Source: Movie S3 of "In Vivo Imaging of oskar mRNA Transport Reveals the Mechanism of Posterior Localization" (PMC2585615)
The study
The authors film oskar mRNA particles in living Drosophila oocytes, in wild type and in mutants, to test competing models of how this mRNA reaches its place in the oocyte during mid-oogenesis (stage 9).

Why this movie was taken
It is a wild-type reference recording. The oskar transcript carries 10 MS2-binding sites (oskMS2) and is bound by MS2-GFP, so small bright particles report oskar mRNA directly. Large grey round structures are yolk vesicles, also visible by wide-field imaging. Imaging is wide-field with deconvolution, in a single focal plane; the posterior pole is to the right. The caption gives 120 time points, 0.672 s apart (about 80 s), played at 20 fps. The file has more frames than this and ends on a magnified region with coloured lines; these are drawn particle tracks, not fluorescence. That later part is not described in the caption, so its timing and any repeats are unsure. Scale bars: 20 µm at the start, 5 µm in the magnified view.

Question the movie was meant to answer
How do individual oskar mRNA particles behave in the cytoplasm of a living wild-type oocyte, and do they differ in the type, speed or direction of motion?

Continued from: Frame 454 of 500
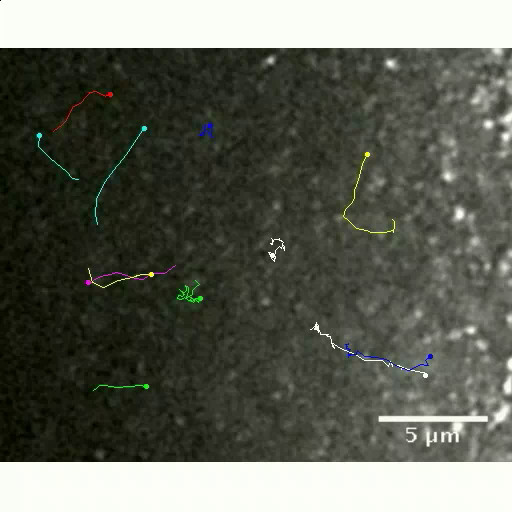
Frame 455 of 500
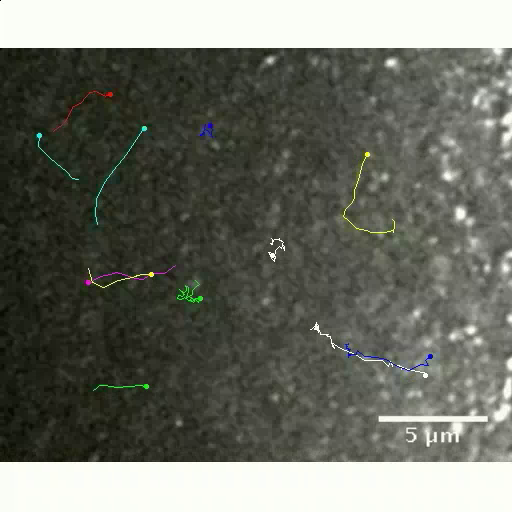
The oscillating bright rod near the cortex is probably several separate oskar mRNA particles, because it now resolves into a row of compact MS2-GFP spots with one beside it. Two of the spots in the row keep their places within about 0.1 µm, while the one beside it may have shifted about 0.2 µm, too little to call a run. The rod therefore gives no support for RNA streaming anteriorward along a microtubule.

Elsewhere the RNA looks paused over this step of one time point at most. The bright particle in front of the crescent and the isolated spot nearer the row stay within about 0.1 µm. A faint companion of the bright particle becomes more distinct without a path, probably through focus or contrast. No drawn track lengthens, not even those of the confined particles, although tracking may simply have ended.

The whole cytoplasm brightens along with the particles, so this does not show newly delivered RNA.

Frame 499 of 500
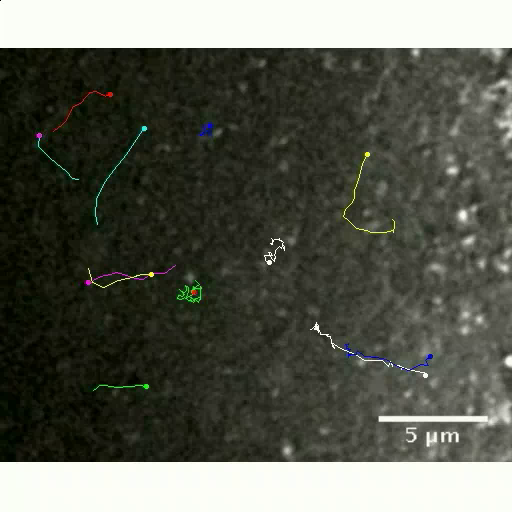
The oocyte's oskar mRNA stays mostly local to the end, with no new tracked run over about 15 s. Three tracked particles keep jittering: their markers end about 0.4 µm or less from where they began, and their paths double back within patches about a micrometre wide. Over the whole replay, two of them spread steadily with time, as slow diffusion would make them (roughly 0.004 µm²/s), while the third levels off as if caged. These are single tracks, so the distinction is tentative, but in either case such RNA covers well under a micrometre in the time a motor would carry it several.

Near the cortex, the MS2-GFP spots blur into a dim row and then return as compact spots within about a micrometre. No bead advances along it, so this row is best explained by particles rearranging or crossing focus. It lies deeper inside the magnified area than the row that stretched anteriorward at frame 108, and so does not explain that one.

The posterior crescent persists as everything dims. Overall, slowly wandering particles, fast runs in several directions and no common flow favour motors on a weakly polarized microtubule network, but the selected tracks cannot measure the posterior bias.

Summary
The wild-type oocyte localizes *oskar* mRNA while most of it sits still and a few particles run. The posterior crescent is present from frame 1 and persists for the roughly 80 s of recording; most particles near it pause or wander within about a micrometre. Yolk drifts at only 0.01-0.02 µm/s where it can be measured, so there is no strong streaming. The crescent does not measurably grow, so delivery itself is not seen.

Frames 141-260 replay the recording magnified, one time point per frame; frames 261-500 replay it with tracks, two frames per time point. One particle runs about 5 µm sideways and poleward in the first 6 s, and another about 4 µm anteriorward between roughly 16 and 24 s. From about 29 to 50 s, five of six running particles end nearer the pole. Afterwards the followed tracks only jitter. Near the cortex, outside the magnified area, a row of RNA advances anteriorward at about 0.2 µm/s (frames 82-102). Field-wide dimming probably reflects bleaching, focus or display. Kinesin-1 could explain the runs: in the study's kinesin-mutant recording, RNA forms no posterior crescent and few particles move fast. In this movie neither motors nor microtubules are labelled.

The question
The movie answers partly. Particles clearly differ: three tracked particles stay local while nine make directed runs (frame 499). MS2-GFP signal follows all nine drawn runs in the unmarked replay, although some are faint. Runs average about 0.3-0.8 µm/s with steps up to about 1.2 µm/s, and some particles creep or pause first (frames 293, 348, 349 and 412). Published averages are 0.36-0.47 µm/s (PMC5643094). Two of the local particles spread like slow diffusion rather than being strictly caged. Directions are mixed: six runs end nearer the pole and three farther away, while close neighbours stay still. This argues against bulk flow and favours a weakly polarized network, without excluding trapping of RNA at the pole. The tracks are few and selected, so the moving fraction and posterior bias remain unmeasured here; larger surveys found about 12% mobile and 65% of runs posteriorward (PMC5643094).

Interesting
1. Two particles follow almost the same poleward route, starting and pausing separately (frames 349-412). They may share a microtubule or bundle, with motors engaging independently. Confidence is moderate to good, since both spots can be seen; two-colour imaging of RNA and microtubules would test it.

2. An anteriorward run and a later poleward run nearly overlap (frames 313-412). Mixed-polarity microtubules or opposing motors could explain this. The opposite directions are secure. One particle reversing is less likely, because a spot stays near the end of the first run as the second departs, but it is not excluded. Imaging RNA with a plus-end marker such as EB1, then impairing kinesin-1 or dynein, would separate these explanations.

3. One particle near the crescent passes a stationary neighbour heading anteriorward, then bends sharply sideways (frame 412). It could have switched microtubules, and RNA near the pole may still be mobile. The turn itself is well supported, since the spot is visible; the switch is a guess, and the particle was not seen leaving an anchor. Photoactivating RNA-bound reporter at the cortex, with faster imaging in three dimensions, could reveal release and track switching.

